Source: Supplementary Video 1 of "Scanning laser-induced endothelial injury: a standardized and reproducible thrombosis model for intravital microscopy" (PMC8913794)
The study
The authors use the 405 nm laser of a confocal microscope to scan a preset spot on the wall of a mesenteric vein in living, anaesthetised young male C57BL/6 mice, then film the thrombus and test antithrombotic drugs.

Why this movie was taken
The text cites it with the time course after injury at the chosen settings (75 µm circle, 5 µs per pixel, aimed 7 µm to the lumen side of the endothelium); no drug is mentioned. It appears to be one tilted 3D view of confocal Z-stacks. Blue: platelets (injected anti-GPIbβ antibody). Red: fibrin (injected antibody). Green: most likely elastin autofluorescence in the vessel wall, as in the paper's other figures. Stacks were normally taken every 60 s for 7 min, then every 120 s for 10 min; the field is normally about 250 × 250 µm. No clock or scale bar is visible in the frames seen, and exact frame times are not given. The caption gives no details.

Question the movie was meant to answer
How do the platelet and fibrin signals at the injury site change in amount, shape and position over time?

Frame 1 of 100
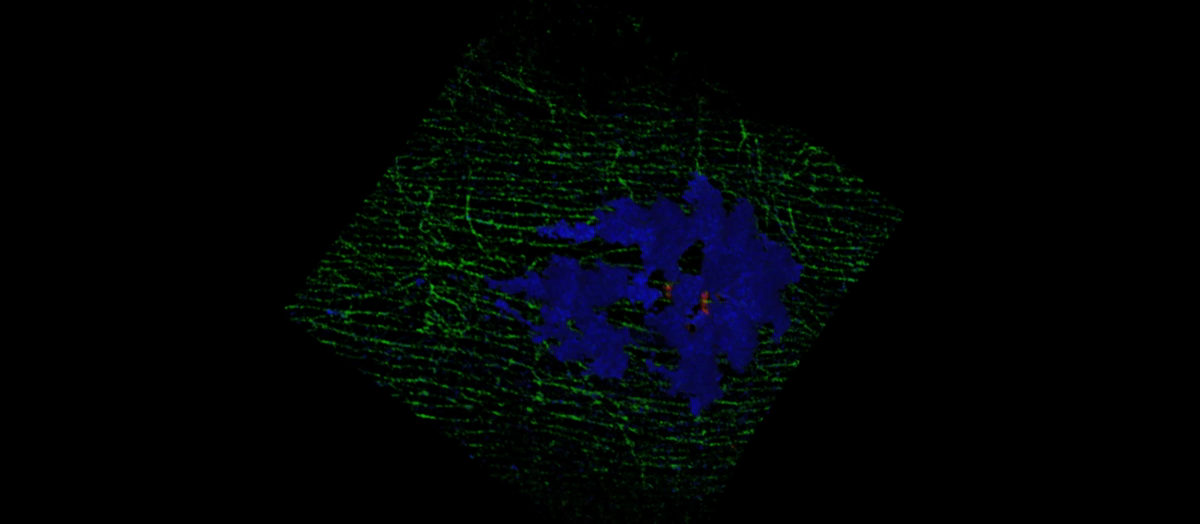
This is the wall of a living mesenteric vein, where a single layer of endothelium normally keeps flowing platelets quiet and separated from the collagen and tissue factor beneath. The laser damages a small patch of that lining. In other injury models, platelets then catch on von Willebrand factor through GPIb and on exposed matrix through collagen receptors, and recruit one another with ADP and thromboxane, while thrombin activates more platelets and cuts fibrinogen into fibrin. The movie follows how these two arms, platelet accumulation and fibrin formation, develop in amount and place.

The response is already under way: platelets form a broad, ragged sheet over the wall, spreading well beyond the 75 µm target if the field is the usual size. Because GPIbβ marks resting and activated platelets alike, this signal reports accumulation, not activation. Its lobes and gaps suggest several clusters merging, and the tongues on one side, roughly parallel to the elastin fibres, may be shaped by flow, whose direction is not shown.

Fibrin appears only as a few small deposits beside gaps within the platelet mass. Those are the places where this view, with platelets lying over the wall, lets deeper signal through, so clotting may already be wider than it looks. In another recording from this paper (Supplementary Video 2, probably fibrin near the wall), patches already lie across the 75 µm target at the first time point. Whether fibrin lags behind platelets therefore cannot be judged here. The elastin fibres look continuous around the thrombus and through its larger gaps, so the visible elastic scaffold is not grossly torn.

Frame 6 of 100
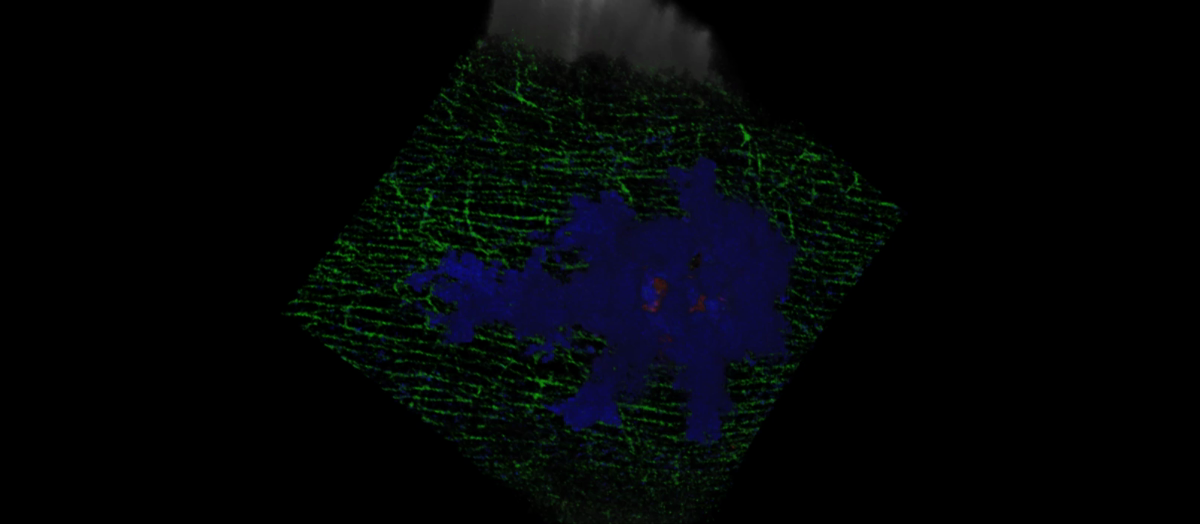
Platelet recruitment and visible fibrin are both increasing. Platelets have closed most of the gaps in the sheet, joining its lobes into one mass, and extended it along the elastin fibres on the side that already carried tongues, with shorter lobes to either side; wall coverage is up by about 40%. The opposite edge barely moved, which strengthens the idea that flow is shaping growth and makes the tongue side probably downstream. All this appears in one step, so it likely spans a single stack interval, perhaps a minute. Released ADP and thromboxane would explain platelets sticking to platelets well beyond the burn. One thin tongue is gone from its earlier place, so the margin is probably loosely held and rearranging or shedding.

Visible fibrin has roughly doubled in area even as platelets close over it, and it stays central: one deposit has enlarged and now curves around a platelet knot, with faint patches nearby. This is consistent with thrombin activity staying near the injury, although fibrin under the surrounding platelets would not be seen. The platelets' dimmer signal need not mean fewer platelets.

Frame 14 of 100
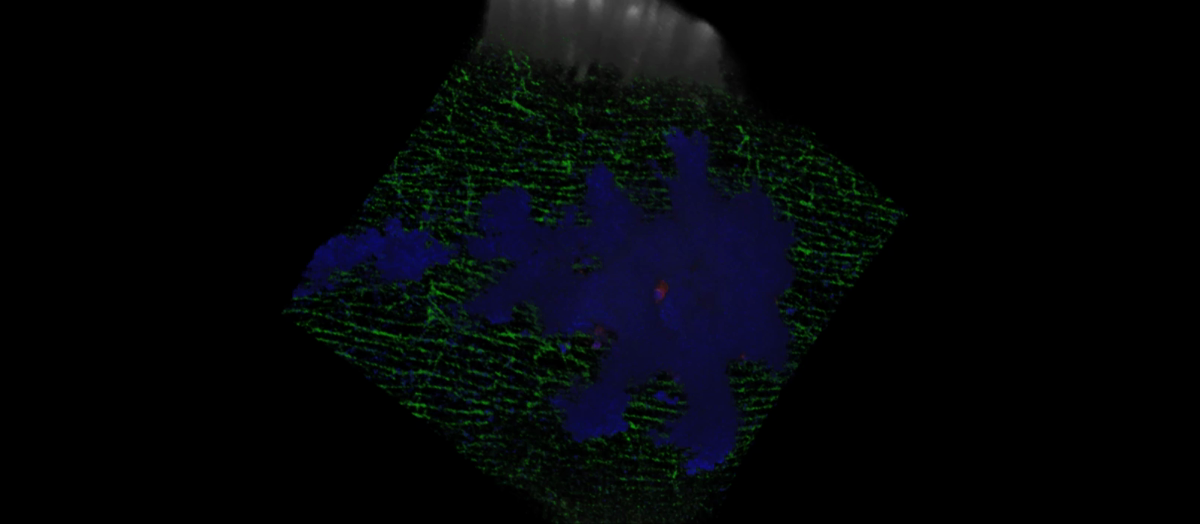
The platelet mass is still growing but is also coming apart at its tongue side. Platelets have built broad new lobes there, while a separate aggregate now lies further along that side, reaching the field edge and split from the main mass by a narrow gap. Elastin shows again where part of the old tongue sat, so some platelets left the wall. The tongue's outer end probably broke free and slid or re-attached downstream, though fresh local adhesion could also explain the aggregate. Lobes on both flanks have also lengthened across the elastin fibres, so growth is not only along the presumed flow. The opposite edge again holds, further supporting flow toward the tongue side. Weak contacts far from the injury, where thrombin and ADP are presumably diluted, would make the tongue margin easy to shear off.

Visible fibrin has roughly halved, to one central spot with faint new patches near the platelet margins, so detectable fibrin is no longer strictly central. Overlying platelets probably hide the rest. Washout cannot be excluded; fibrinolysis is less likely this early, since in another mesenteric laser model fibrin kept building for about 20 minutes and plasminogen gathered more slowly than fibrin formed (PMC4373877).

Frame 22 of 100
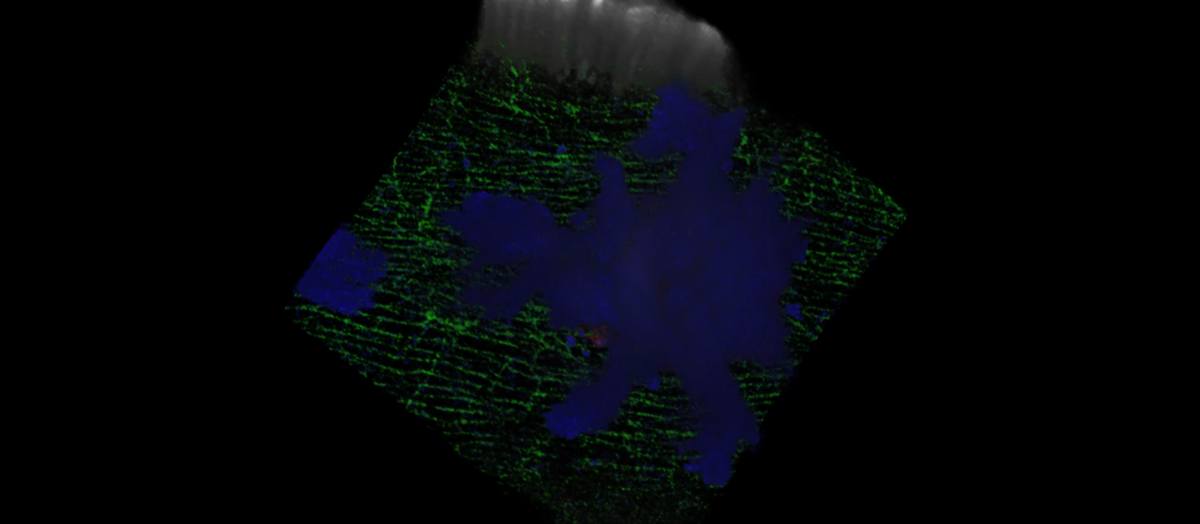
Platelets keep accumulating while the thrombus keeps giving up material on its tongue side. The separated aggregate has lost the end that faced the main mass and survives as a compact block at the field edge, with elastin exposed across a much wider gap. It probably slid downstream and partly out of view, or broke up and was replaced by another aggregate; either way, bonds out there are weak. In the main mass, platelets have broadened one tongue-side lobe and filled an inner gap, but thinned at a neighbouring lobe, where elastin shows faintly.

The largest gain is sideways: one flank lobe has lengthened and branched across the elastin fibres. Flow alone therefore does not set the shape; platelets may be spreading around the vessel wall, or piling into the lumen, which this tilted view could show as lengthening. The presumed upstream edge has gained only small bumps.

Platelets have closed over the central fibrin spot, leaving a dim patch with a faint fibrin tint in exactly its place, while a deposit persists in a marginal notch. A dim patch where the fibrin sat favours burial under a still thin or hollow platelet cover over outright loss, which remains possible.

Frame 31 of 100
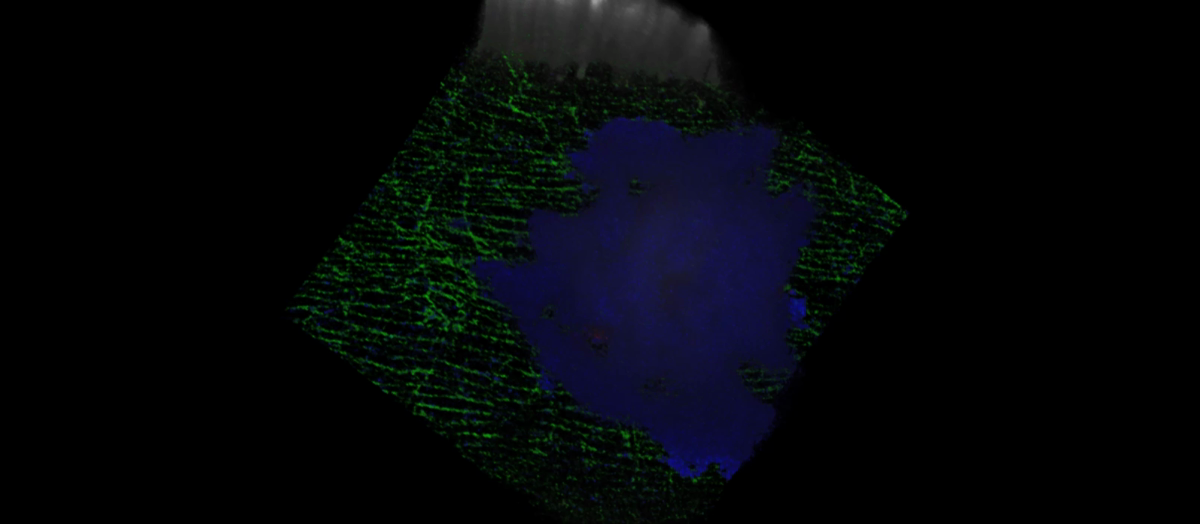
The thrombus is consolidating around its core while shedding its outlying parts. Platelets have filled the deep notches between flank lobes, turning a star-shaped mass into a broad, nearly continuous one, and wall coverage is now about twice that of the first frame. On the presumed downstream side the detached aggregate has vanished and the broad lobe has been cut back, re-exposing elastin. This all appears in one step, so the order of loss and filling is unresolved.

The isolated block probably embolised, since contraction of the main mass could not pull in something already separate. Platelet actomyosin acting through αIIbβ3 may have drawn in the attached lobes, but shear could equally have removed them. Filling the notches probably needed fresh recruitment, perhaps where sheltered flow lets ADP and thrombin build up.

The flank lobe that had lengthened across the elastin fibres has lost its tip, so that growth was partly temporary. The presumed upstream edge has filled some hollows, but its outermost reach barely moves. The notch fibrin persists in place, now dim and surrounded by platelets, its visible area down to about a quarter, showing directly how platelets can engulf a deposit. The dim central patch also stays where the earlier fibrin spot lay, so the platelet cover there remains distinct.

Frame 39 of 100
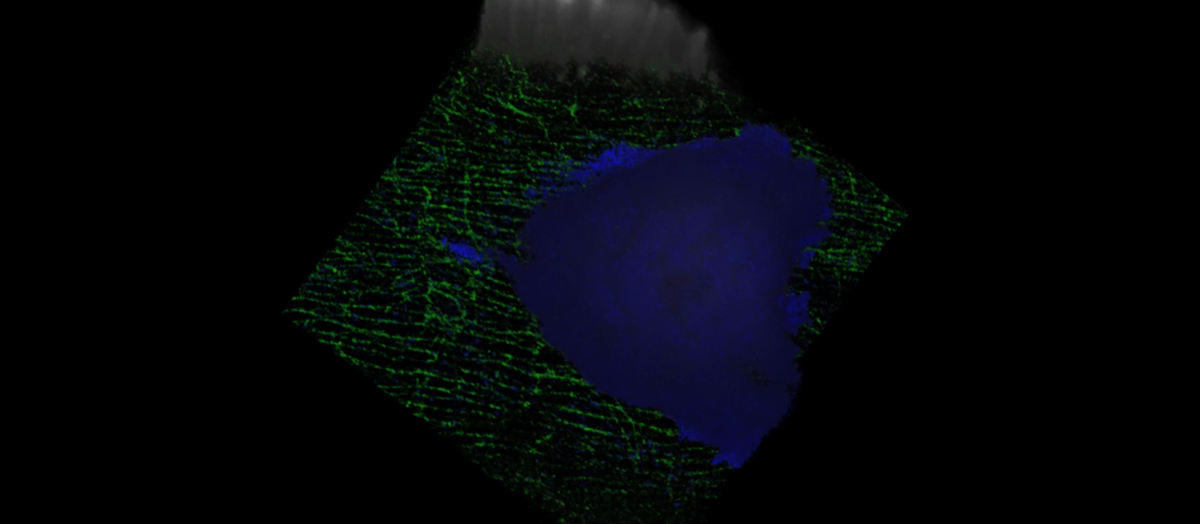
The platelets have reorganised from a lobed sheet into a compact mass with a smoother outline, with little change in the wall area they cover because gains and losses nearly balance. They have sealed the inner holes, nearly filled the tongue-opposite notch, and pushed the presumed upstream edge outward where it meets one flank, while its middle holds. A broad flank lobe has gone, leaving a sloping edge fringed by a thin, patchy platelet layer over re-exposed elastin. The tongue has narrowed too, ending in a small aggregate joined to the mass by only a faint bridge.

Shear probably trimmed the projections, leaving the most firmly attached platelets behind, while αIIbβ3-linked actomyosin contraction may have tightened the rest. Smoothing could also come from growth into the lumen, with a rounded surface masking an irregular base; this single view cannot separate these.

The notch fibrin is no longer visible, as expected if the platelets surrounding it finished burying it, though loss remains possible. Vanishing fibrin signal therefore cannot be read as declining clotting.

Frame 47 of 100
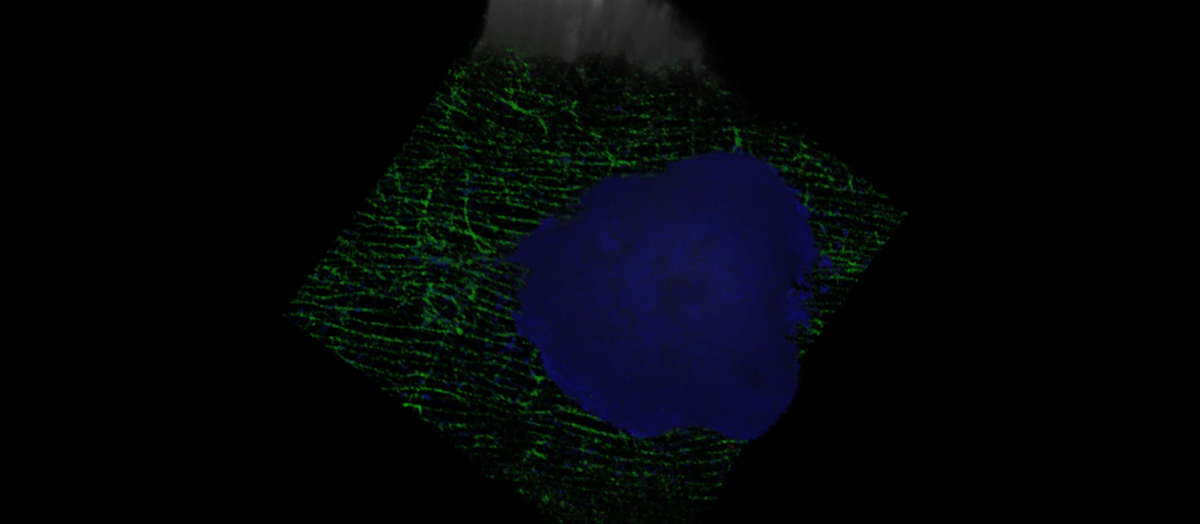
The platelet mass is rounding up and losing ground: its corners have pulled in, while platelets have filled out the flatter downstream-facing side between the tongue and one flank. The tongue's outer aggregate and the thin fringe on the opposite flank are gone, re-exposing elastin; only a faint trail of platelets marks the old tongue. These parts, thin or barely attached, probably washed away, although the fringe could partly have been drawn in.

The corner where the presumed upstream edge had just advanced has given that ground back, while the middle of that edge has pushed out slightly as a ragged, perforated patch. Retreat at both flank corners is hard to explain by downstream shedding alone, so it modestly strengthens the case for αIIbβ3-linked actomyosin contraction. The ragged patch and the new downstream bulge could be fresh recruitment or displaced platelets.

Wall coverage has fallen by almost a tenth, with about twice as much area lost as gained, so loss and contraction now outpace recruitment at the wall; thickness cannot be judged. A dim patch still marks the site of the early central fibrin, but fibrin itself remains undetected, leaving clotting beneath the platelets unresolved.

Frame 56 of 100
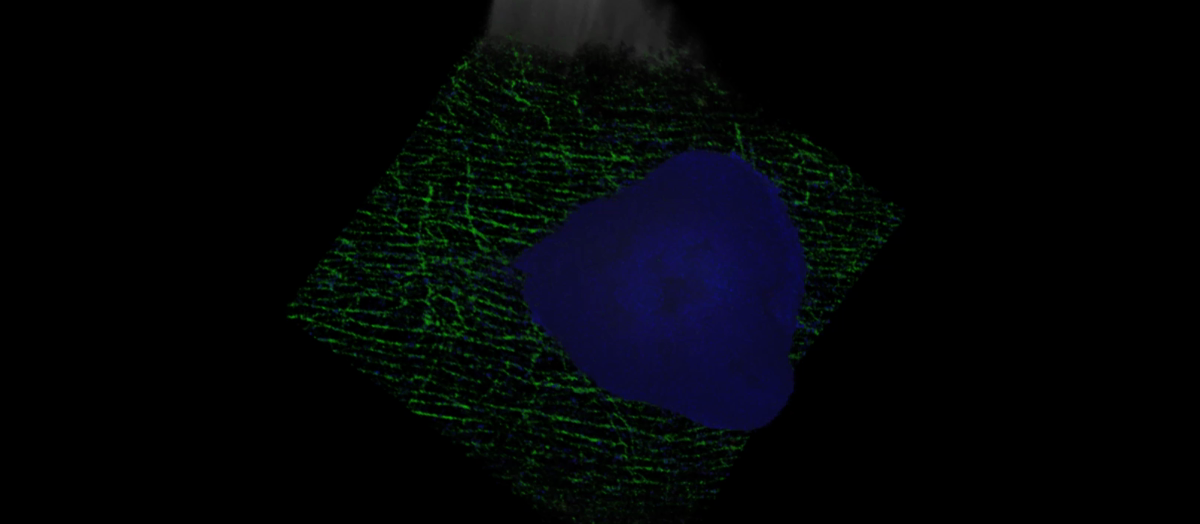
The thrombus loses wall coverage faster: it covers about 15% less wall than one step earlier, and almost nothing has been gained to offset that. The bulge that had filled out between the tongue and one flank is gone, leaving a nearly straight edge over re-exposed elastin fibres, so that gain was temporary and weakly held. The change comes in one step, leaving open whether the bulge sheared off or was pulled in.

On the presumed upstream side, the ragged, perforated patch has been replaced by a smooth, drawn-in edge. With so little new coverage, its outer platelets were probably trimmed or pulled in, although a few gaps may have been plugged. Smoothing and retreat on several sides fit continued αIIbβ3-linked actomyosin contraction. Another possibility is that the outer platelets' ADP supply is fading: a model of arterial thrombi links the shrinkage of their outer shell to a brief burst of ADP (PMC13004377). Only a short point remains of the tongue, and its trail has faded, consistent with little material now leaving that way.

The dim central patch persists over the site of the early fibrin, perhaps a surface hollow or poor antibody access rather than fewer platelets. Fibrin remains undetected, and thickness cannot be judged, so a smaller footprint need not mean a smaller thrombus.

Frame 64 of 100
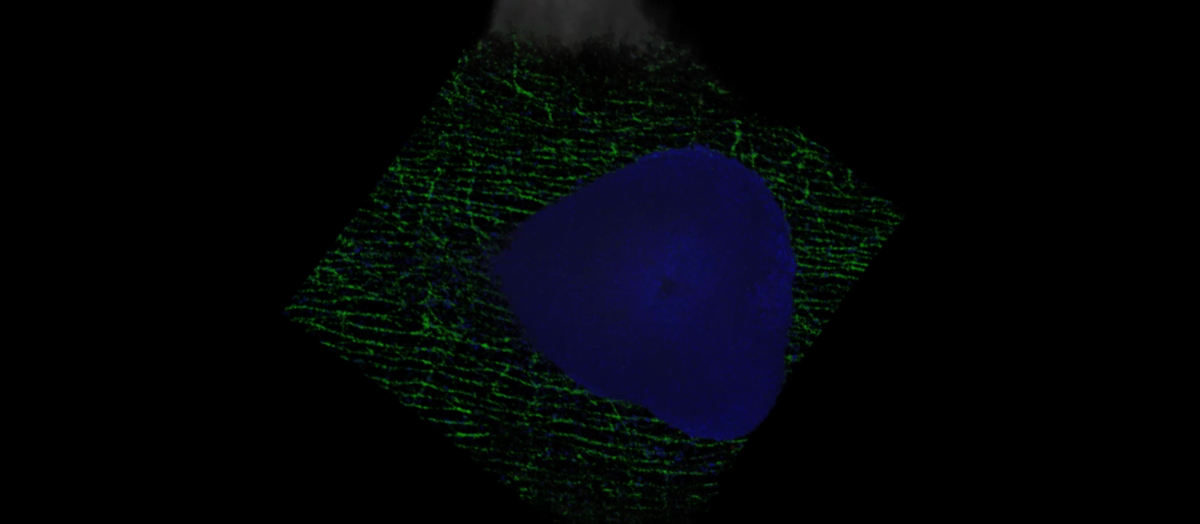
The thrombus is regaining ground downstream while yielding slightly upstream, recovering a little over half of the wall coverage lost in the previous step but staying well below its earlier maximum. Platelets have filled the concave flank beside the tongue and advanced the whole blunt tip over elastin, while the presumed upstream edge has drawn in. If the usual schedule applies, this is the first two-minute step, so it allows twice as long for change as the earlier ones. Nearby elastin landmarks barely shift, so wall movement alone does not explain the retreat. Gain on one side and loss on the other fit shear pushing a deformable mass downstream, but fresh adhesion in the sheltered wake plus trimming or αIIbβ3-linked contraction upstream would look the same. Contraction alone cannot explain the downstream advance.

The tip is blurred and scattered platelets lie beyond it, probably a loosely held zone of arrival or shedding. Elsewhere the margin is smoother, with its upstream notch largely gone, and the dim central patch has shrunk to about a quarter of its area in the same place, consistent with a surface hollow filling in. Fibrin remains undetected.

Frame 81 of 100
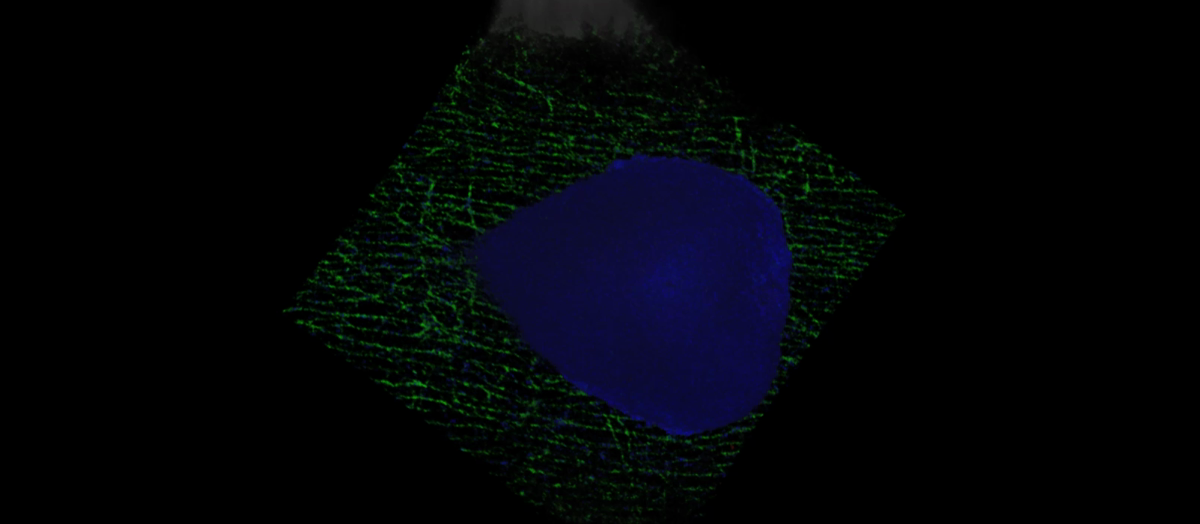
The platelet mass is being reshaped around an anchored centre by alternating loss and gain, with little net change in wall coverage. In the first step it mainly slims: both flanks and the corners give up platelets, elastin reappears there, and only the narrow tip advances. In the second step almost all the change is gain, as platelets advance the tip again and fill both shoulders beside it, while the middle of the upstream edge hardly moves. Tip growth in two successive steps makes random margin turnover less likely there and strengthens the case for new platelets settling in the sheltered wake. Slimming and refilling at the flanks in separate steps argues against the whole mass simply creeping downstream.

The dim central spot holds its place as it shrinks and then closes, and elastin landmarks stay put, so the thrombus is probably not sliding. In other injury models, a tightly packed, P-selectin-rich core with fibrin in its innermost part carries a looser, ADP-dependent shell (PMC7664321); such a shell could be trimmed at the flanks here and regrow in the wake. GPIbβ signal cannot distinguish these layers. The spot's gradual closure fits a surface hollow filling in. No clear fibrin deposit has emerged at the surface.

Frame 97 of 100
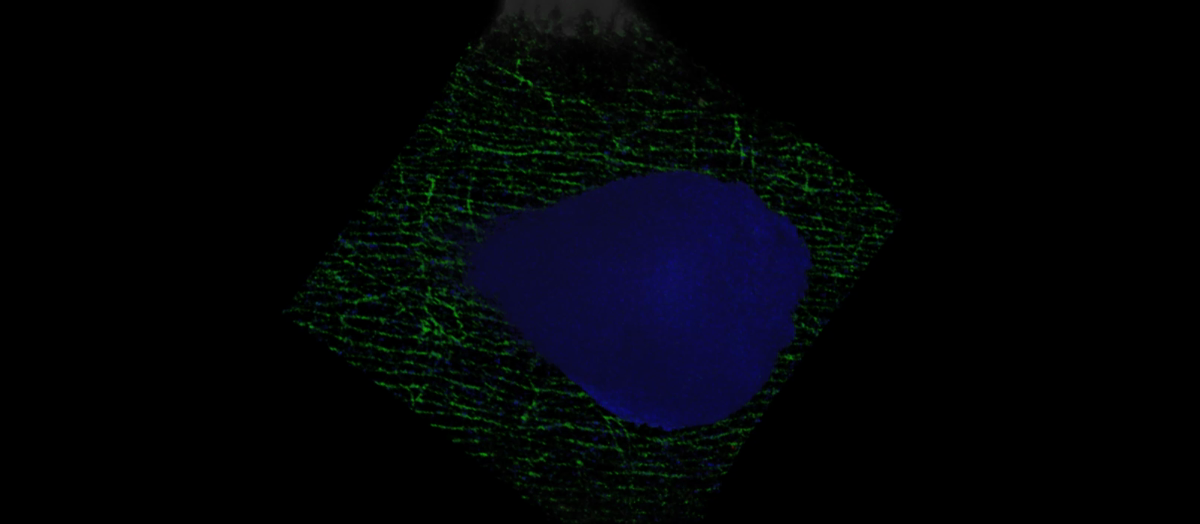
The platelet mass is still turning over at its margin late in the movie, lengthening along the presumed flow axis and narrowing across it, with little net change in wall coverage. First its upstream face becomes rounder as a grainy patch smooths over and the flanks draw in slightly, while the tip holds. Then platelets push that face out in new, uneven lobes with a small notch, and the blunt tip extends downstream.

Elastin landmarks stay put, so the wall has not carried these edges outward. The flank on one side draws in and turns concave beside the tip, re-exposing elastin. Shear trimming or αIIbβ3-linked contraction could explain that narrowing, but the upstream advance probably needs fresh adhesion, or platelets displaced from within the mass. Rough growth followed by smoothing has now recurred there, suggesting that new platelets are packed in or the loosest ones washed off.

The upstream edge thus both gains and loses platelets, so the longer shape does not come from downstream growth alone. The central spot stays closed, and fibrin remains undetected at the surface.

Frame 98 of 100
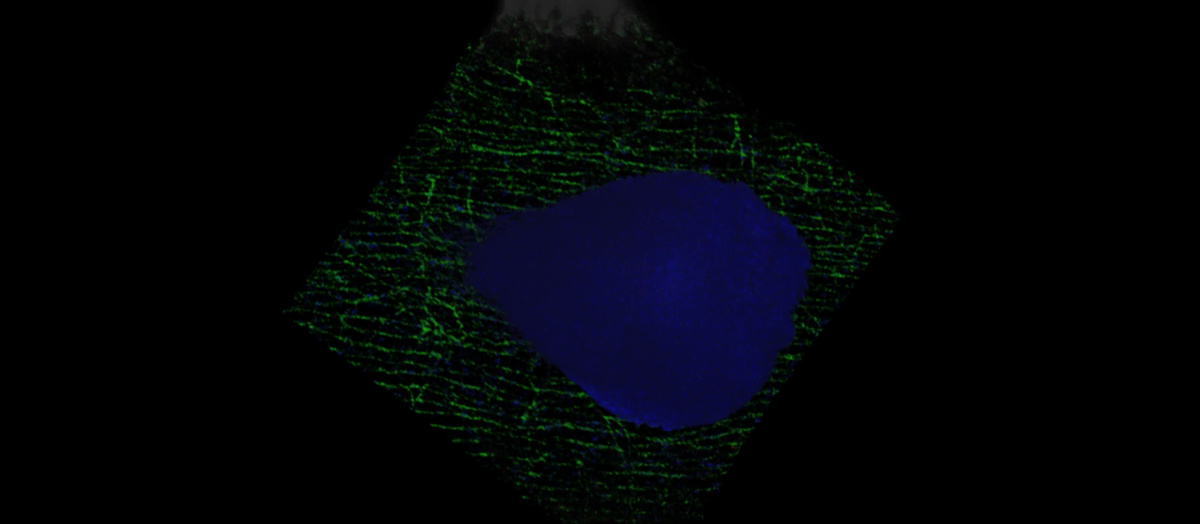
The thrombus shows no visible change here: the platelet margin, the small upstream notch, the blunt downstream tip and the surrounding elastin fibres all match the previous frame, and no fibrin has appeared at the surface. Earlier changes came in abrupt steps, so this is probably the same Z-stack displayed again. The match therefore cannot show that platelet recruitment, shedding or contraction has stopped.

The last resolved state remains one compact, elongated platelet mass on the vein wall, without the separate aggregates or open gaps seen early on. Its persistence implies that attachment near the injury withstands flow better than the lost outer lobes did, probably through integrin bonds and perhaps buried fibrin. The final upstream lobes were not followed long enough to tell whether they would be kept.

